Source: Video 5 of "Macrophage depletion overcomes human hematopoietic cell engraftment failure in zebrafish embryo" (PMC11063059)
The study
The authors label human blood cells (the Jurkat leukaemia line or cord blood CD34+ cells) with a lentivirus, inject them into zebrafish embryos, and follow the grafted cells and the host's innate immune cells by live imaging.

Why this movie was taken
It follows grafted cells and host macrophages together in one living embryo. The host is a Tg(mpeg1:mCherry) zebrafish, in which macrophages express a red fluorescent protein described as membrane-targeted. The grafted Jurkat cells express a nuclear form of GFP (green). No macrophage-depleting treatment is mentioned for this movie. The legend gives 2 days after transplantation, in a 4-day-old embryo; the main text instead gives 0-15 h after transplantation, so the stage is not fully certain. The body region is not stated. Single panel, confocal; each frame is a maximum projection of 5 planes 0.8 µm apart, one frame every 3 min, with a printed clock from 0 to 198 min. Scale bar 20 µm. A white arrowhead marks one place to watch.

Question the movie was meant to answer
How do the host macrophages and the grafted human cells behave relative to each other over time?

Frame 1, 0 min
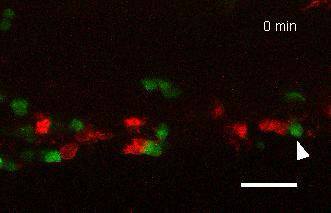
Two cell populations share this living embryo: human Jurkat leukaemia cells, seen only by their GFP-filled nuclei, and the host's macrophages, outlined by membrane mCherry. At this age the fish has essentially no working adaptive immunity, which matures only at 2-3 weeks (PMC7895829), so innate phagocytes are the main cells that could act against a graft. Macrophages normally patrol tissue, probe surfaces with protrusions, and engulf targets displaying "eat-me" signals such as exposed phosphatidylserine. Human "don't-eat-me" signals may be poorly read by fish receptors. The movie asks whether contact here is passing, sustained, or ends in engulfment.

At the start, both populations lie mostly along one band, perhaps a vessel or the tissue beside it. Several macrophages already abut grafted cells: an elongated one ends against the nucleus at the arrowhead, a ragged one partly overlaps a central nucleus, and a rounded one, with a bright rim and dim interior, presses against another. Since the Jurkat cytoplasm is unlabelled, true membrane contact could extend beyond the visible nucleus. Other nuclei stand free. No nucleus is clearly enclosed by macrophage membrane, and overlap in a projection cannot prove uptake. Most nuclei are compact and smooth, but one dim GFP-positive body about 2.5 µm across, roughly half their width, lies beneath the macrophage behind the arrowhead pair. It may be a fragment of a dead Jurkat cell, or a nucleus at the edge of focus.

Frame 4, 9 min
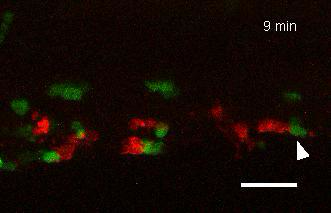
Macrophages are actively probing the grafted cells and making new contacts within minutes. The central macrophage that lay apart from its neighbouring Jurkat nucleus sends out a process that advances by 3 min, reaches the nucleus by 6 min and still overlaps its edge at 9 min; such reach is probably driven by actin polymerisation. Further along the band, the previously elongated macrophage bunches up beside another Jurkat cell, whose nucleus draws out a narrow tip toward it at 3 min, before their signals overlap at 9 min. The tip could reflect the Jurkat cell's own crawling, or macrophage tugging.

Existing contacts hold: the arrowhead pair stays together although its nucleus becomes less round, and the formerly rounded macrophage elongates without leaving its partner. No nucleus is enclosed, so this looks like adhesion and sampling rather than engulfment.

Above the band, an elongated Jurkat nucleus enters by 6 min and, if it is the same cell, advances about 15 µm by 9 min, too slow for free blood flow.

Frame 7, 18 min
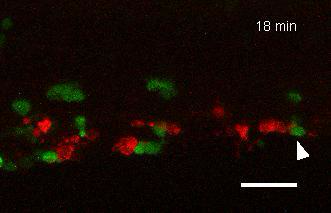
Macrophages are now crawling over and past grafted cells without taking them up. The central macrophage that had reached a Jurkat nucleus extends beyond it by 15 min. By 18 min much of its mCherry membrane lies on the far side, with a thin, beaded strand behind. That is roughly 1 µm/min, consistent with actin-driven crawling, and the nucleus barely moves. Their overlap could mean membrane passing above or below the cell, so it does not show engulfment.

Just below, the macrophage rounds up, then shifts about 3 µm away from its partner; the Jurkat nucleus lengthens toward it and they stay abutted. Adhesive pulling or the Jurkat cell's own crawling would both explain this.

Further along the band, a Jurkat nucleus narrows into two joined lobes beside macrophage membrane, perhaps from squeezing, tugging or early fragmentation.

The arrowhead pair holds, with slight overlap at 18 min. Above the band, the Jurkat cell that entered at 6 min now rocks in place, so it has probably lodged or adhered. The bent shape ahead of it is most likely two overlapping nuclei, which lay apart at 6 min.

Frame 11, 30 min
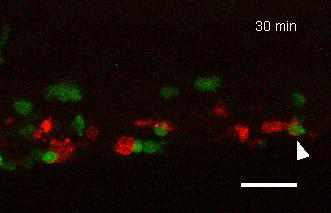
Macrophages are tightening their hold on grafted cells, and partial wrapping is now plausible. At the arrowhead, mCherry membrane spreads over much of the nucleus's near side while the macrophage body stays behind, joined by a narrow bridge. Membrane also overlaps more of the lower Jurkat nucleus at the far end of the band. These could be early phagocytic cups or sheets lying above or below the cell; neither nucleus is clearly sealed in. The central macrophage did not crawl away: its far-side membrane shrinks back and it remains draped over its partner. Behind the arrowhead pair, the neighbouring macrophage touches the small GFP-positive body with a process at 30 min.

The lengthened Jurkat nucleus beside the rounded macrophage resolves by 21-24 min into a small body against the macrophage and a larger one behind, either a pinched lobe or fragment, or two cells that previously overlapped. By contrast, the two-lobed nucleus becomes one tapered body, favouring reversible deformation over fragmentation.

Above the band, one of the two overlapping Jurkat cells jumps about 17 µm between 24 and 27 min and stops again, leaving its dimmer partner in place. After more than 20 min at rest, a move this quick suggests a cell briefly freed and pushed by flow, although fast crawling is possible.

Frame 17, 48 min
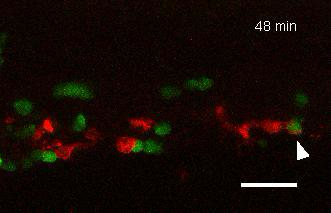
Macrophages almost surround two grafted cells and then let go, which argues against steady progress towards engulfment. At the arrowhead, mCherry membrane lies all round the nucleus's outline at 33-36 min, withdraws by 39-42 min, spreads again at 45 min and then persists mainly along one edge; the pair holds. The central macrophage likewise covers nearly the whole outline of its partner at 33 min, tapers to its edge at 39 min, briefly reaches it again at 45 min, and lies alongside without overlap by 48 min. The nucleus left behind is rounded and intact, so this looks like reversible sampling, although unlabelled cytoplasm may still touch. Full coverage in one projection is therefore not uptake.

Overlap at the lower far-end nucleus lessens, while that macrophage repeatedly extends and retracts a thin process towards a dimmer macrophage. Behind the arrowhead pair, a neighbouring macrophage stretches until their membranes look continuous at 48 min, probably touching or overlapping processes rather than fusion.

The rounded macrophage keeps its grip on the small GFP-positive body beside it without visibly internalising it, making rapid clearance of a fragment less likely.

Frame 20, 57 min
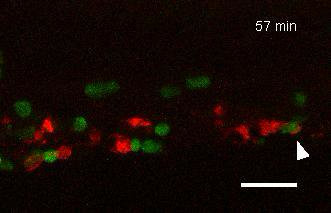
Macrophage membrane now flanks some grafted cells on two sides, but through redistribution rather than clear engulfment. At the lower far-end Jurkat nucleus, the macrophage withdraws its thin process and rounds into a smaller body by 54 min, while mCherry appears on the nucleus's opposite side and by 57 min spreads over the dimmer Jurkat nucleus beyond. The macrophage has probably flowed past one cell to sample the next, although a second macrophage could have arrived. The bright nucleus stays round and intact, with no closed rim around it.

At the arrowhead, the Jurkat nucleus lengthens toward the macrophage body, and mCherry persists along its far edge at 54-57 min. Partial wrapping or pulling would explain this. The neighbouring macrophage separates again, supporting transient contact rather than fusion.

The central macrophage stays detached, whereas the rounded one keeps its hold. Above the band, the long nucleus shifts about 10 µm by 51 min, then largely stalls, consistent with intermittent lodging if it is one cell.

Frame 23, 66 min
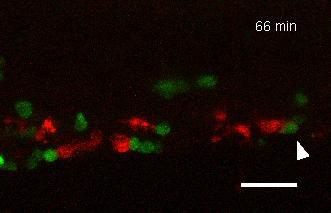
Macrophages release one grafted cell while reaching toward another, so the two-sided contact at the lower far end was brief. The mCherry membrane covering the dimmer Jurkat nucleus is gone by 60 min, leaving the neighbouring bright nucleus intact. On that nucleus's other side, the macrophage is joined to a fainter macrophage by a strand that thickens by 66 min, probably a contact or one stretched cell. At the arrowhead, the far-edge mCherry also disappears by 63 min and the nucleus becomes more compact, favouring partial wrapping that relaxed over a closing cup. The central macrophage again sends a thin process to its former partner, while the rounded one keeps its hold.

A free Jurkat nucleus nearby turns from round to tapered by 63 min without visible macrophage contact, so intrinsic motility or confinement can probably deform these cells without tugging.

Above the band, the long nucleus apparently advances over 20 µm by 63 min, then stalls among others, fitting stop-and-go passage through a narrow channel.

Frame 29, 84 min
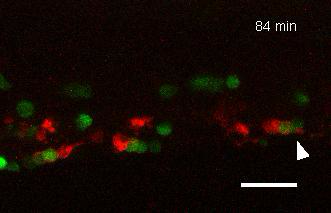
Macrophages are renewing their wraps around grafted cells they had partly released, so contact here cycles rather than ending. At the arrowhead, coverage stays low until 75 min; by 78 min mCherry membrane appears on all sides of the near nucleus as a rim brighter than its centre, and it largely holds to 84 min while the nucleus shifts about 3 µm toward the macrophage body. By 84 min membrane also lies beyond it, beside a second, dimmer GFP-positive body. A rim fits membrane folded round the cell better than a sheet above it, so this may be a phagocytic cup, although the earlier full coverage relaxed. At the lower far end, the macrophage again covers its Jurkat nucleus while the strand behind it thins and parts from a fainter mCherry body, suggesting a retracting tail or a second macrophage separating.

The neighbouring macrophage touches the small GFP-positive body beneath it at 69 min without removing it. The rounded macrophage again overlaps its partner. The central macrophage has withdrawn its process, leaving its former partner intact.

The tapered free nucleus rounds up by 81-84 min without visible macrophage contact, confirming that such deformation is reversible. Above the band, the leading nucleus advances about 9 µm and becomes round as it stops; a follower gains about 12 µm behind it, one stays behind, and another enters by 84 min, consistent with slow, crowded passage along a channel.

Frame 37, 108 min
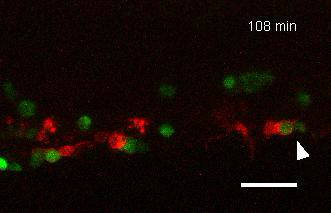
The arrowhead macrophage now surrounds its Jurkat nucleus on every side in projection, making this the strongest candidate for engulfment. The mCherry rim is complete from 96 to 108 min and brighter than the membrane over the nucleus, while the dimmer body beyond, reached by a strand at 93 min, is left outside. A thin projection cannot tell a closed phagosome from a deep cup, and earlier coverage relaxed.

The small GFP-positive body nearby, present since the start, drifts about 2 µm toward this macrophage, which extends a foot to it at 105 min; by 108 min the body is gone. It was probably swallowed as a fragment, but it could have left the imaged planes, and no matching GFP spot shows inside the macrophage. The neighbouring macrophage also extends a process about 8 µm downward, probably exploring.

Beside the rounded macrophage, the larger Jurkat nucleus moves about 3.5 µm to lie against it by 108 min, and the small body between them can no longer be told apart, either hidden or taken up. At the lower far end, membrane still overlaps an intact nucleus.

Above the band, an elongated Jurkat nucleus apparently passes a nearly stationary round one between 99 and 105 min. The round cell is probably adhered, and the passage is wide or deep enough for overtaking, which weakens the narrow-channel idea.

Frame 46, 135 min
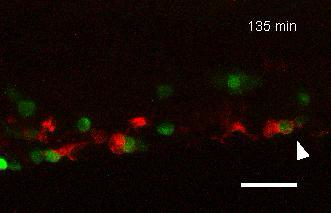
The arrowhead macrophage keeps its Jurkat nucleus surrounded for the whole interval, the first coverage here not to relax within minutes. The mCherry rim stays complete, with a clearly dimmer centre by 117 min, and by 135 min membrane reaches beyond it. The nucleus remains round and its GFP does not fall relative to an untouched nucleus, so there is no sign of acidification or digestion; a slow or stalled cup fits as well as a closed phagosome. The dimmer body beside it fades, perhaps by moving out of focus or being degraded.

Elsewhere, free ends keep exploring. At the lower far end, the macrophage grips its nucleus at one end while its opposite end forks at 120 min, simplifies, then forks again by 135 min. The neighbour behind the arrowhead pair retracts its downward process by 114 min and later spreads sideways, fitting local surveillance. The rounded macrophage keeps its partner; the detached central one compacts.

Above the band, the dim elongated nucleus moves back across the round one between about 120 and 132 min, roughly 12 µm. If it is one cell, this reversal favours crawling or variable flow over the one-way passage I suggested earlier.

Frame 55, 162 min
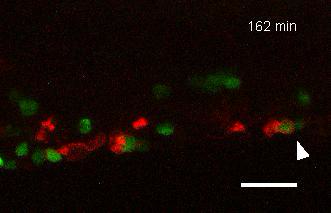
The macrophage at the lower far end keeps hold of its Jurkat cell while remodelling the rest of its body. Its fork is gone by 138 min, and mCherry overlaps the dimmer nucleus beyond at 144 min, then slips beneath it and recedes, another brief sampling. Behind, a strand links to the fainter mCherry body from about 150 min and widens by 162 min into a long, outlined sac without a GFP-positive nucleus inside. This is probably a spreading macrophage or a second one alongside; a large vacuole is possible, but it is not evidence of an engulfed graft nucleus.

At the arrowhead, the complete mCherry rim persists around an intact nucleus. The dim body beside it is clear again by 144 min, so its earlier fading was probably focus or movement, not degradation. The neighbour briefly reaches toward this pair, then compacts.

Above the lower far-end pair, a dim Jurkat nucleus that had lain beside a ragged macrophage moves away: between 141 and 150 min it shifts about 5 µm, sharpens into a compact body and settles. The macrophage does not follow, so proximity alone does not trigger pursuit.

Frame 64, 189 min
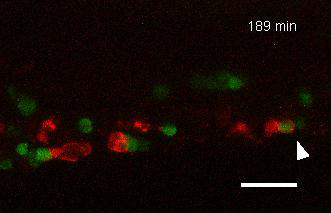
The macrophage at the lower far end keeps its grip and shifts with its Jurkat cell, so the contact seems to hold mechanically without progressing to uptake. Its mCherry overlaps the nucleus around 171-174 min, then recedes to an abutting edge. Between 183 and 189 min the nucleus moves about 4 µm further along, against its dimmer neighbour, and the macrophage follows; pushing, or Jurkat crawling with adhesion, could explain this. The long sac shortens and rounds while joined to the contact by a bright neck, so it is more likely this macrophage's own body than the second cell I allowed. Its dim interior holds no GFP-positive nucleus.

The rounded macrophage briefly overlaps its partner, then rounds up beside it. The central macrophage loosens into a ragged shape, and a faint mCherry spot touches its former partner by 186-189 min, probably renewed probing.

At the arrowhead, the mCherry rim stays complete and the nucleus inside it intact, as a finished enclosure awaiting digestion or a stable deep cup would both look. The neighbour extends a thin process below that pair without clearly touching it.

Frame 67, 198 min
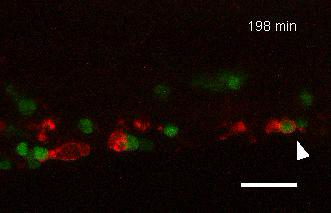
Macrophages end the movie still attached to the same Jurkat cells, with the arrowhead contact the most convincing candidate for engulfment. There, the mCherry rim is still complete at 198 min, as it has been for about 100 min, and a small patch extends beneath the dimmer body beyond. That persistence separates it from the earlier coverages, which relaxed within minutes, although a thin projection cannot distinguish a sealed phagosome from a deep cup. Long duration alone is not proof: in other zebrafish grafts, macrophages embraced leukaemia cells for hours and then released them, while real uptake could finish in about 6 min (PMC11364250). The nucleus remains round and GFP-positive, so there is no sign of digestion.

The central macrophage is again probing its former partner: a beaded process spans the gap at 192 min, then leaves only a spot near the nucleus by 198 min. The rounded macrophage briefly bulges away from its partner at 195 min without letting go, and the lower far-end macrophage keeps its bright neck against an intact nucleus.

Over 198 min, contacts range from repeated sampling to hours-long holding. No intact grafted nucleus visibly breaks up, but one small GFP-positive body vanished beside a macrophage; later killing remains possible.

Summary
Host macrophages sample human Jurkat cells through extending and retracting membrane, and some contacts last for hours. Macrophages normally engulf targets once enough "eat-me" signals outweigh inhibitory ones, but neither signal is labelled here. Several pairs already touch at 0 min. The central macrophage reaches a Jurkat cell by 6 min, covers nearly its whole outline at 33 min, releases it by 48 min and probes again at 186-198 min; the nucleus stays intact. The rounded macrophage keeps grafted cells beside it throughout, and by 108 min a larger nucleus has moved against it while the small GFP-positive body it first held is no longer distinct. At the lower far end, the macrophage repeatedly covers and uncovers one nucleus, then shifts with it by 189 min. At the arrowhead, macrophage membrane surrounds the Jurkat nucleus at 33-36 min, relaxes by 66-75 min, returns on all sides at 78-84 min and forms a complete rim that lasts from 96 to 198 min. That nucleus moves about 4 µm toward the macrophage body between 48 and 84 min, consistent with being drawn in. No intact grafted nucleus visibly disintegrates, but a 2.5 µm GFP-positive body near the arrowhead macrophage, touched at 30, 69 and 105 min, is gone by 108 min. Other Jurkat cells nearby remain without visible macrophage contact.

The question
The movie answers this partly. Macrophages and grafted cells interact dynamically: some contacts are brief and repeated (central pair: 6, 48, 198 min), while others persist through 198 min (rounded and lower far-end pairs). The arrowhead sequence (0, 33-36, 66, 78, 96-198 min) best supports probable engulfment, through contact, wrapping, relaxation and a renewed wrap that holds for about 100 min. The thin projection cannot prove that the phagosome is sealed, and in other zebrafish grafts macrophages embraced leukaemia cells for hours before releasing them (PMC11364250). The nuclear label also misses cytoplasmic contact or nibbling, which macrophages do to blood stem cells in zebrafish embryos (PMC9524573). The enclosed nucleus keeps its GFP relative to an untouched one, so digestion and killing are not shown. Without a macrophage-depleted comparison the movie cannot show whether macrophages limit graft survival.

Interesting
1. The arrowhead wrap relaxes before it holds. Engulfment may need repeated attempts; zebrafish microglia abort about 40% of their phagocytic cups (PMC9674339). Eat-me signals may build slowly, or human CD47 may be partly read by fish receptors and delay uptake. The reversal is fairly certain; the cause is a guess. Three-dimensional imaging with a Jurkat membrane dye, a phosphatidylserine sensor and a pH-sensitive label, plus CD47-deficient Jurkat cells, would test it.

2. A small GFP-positive body stays beside two macrophages for 105 min, then vanishes within one 3-min frame as a macrophage foot reaches it. Uptake of a dead-cell fragment is likely, with moderate confidence; leaving the imaged planes is the alternative. Deeper stacks and a pH-stable second label would decide.

3. The lower far-end macrophage becomes a long, dim-centred sac by 162 min and stays attached to its Jurkat cell at 198 min. It could contain a large vacuole, or simply be a spread cell outlined by its membrane. I am unsure which. Cytoplasmic and lysosomal labels in full-depth stacks would distinguish these.

4. A free Jurkat nucleus tapers by 63 min and rounds by 84 min without visible macrophage contact. Intrinsic motility or confinement is likely, with moderate confidence. Labelling Jurkat actin and host endothelium, with macrophage depletion or Jurkat-specific inhibition of contractility, would test this.

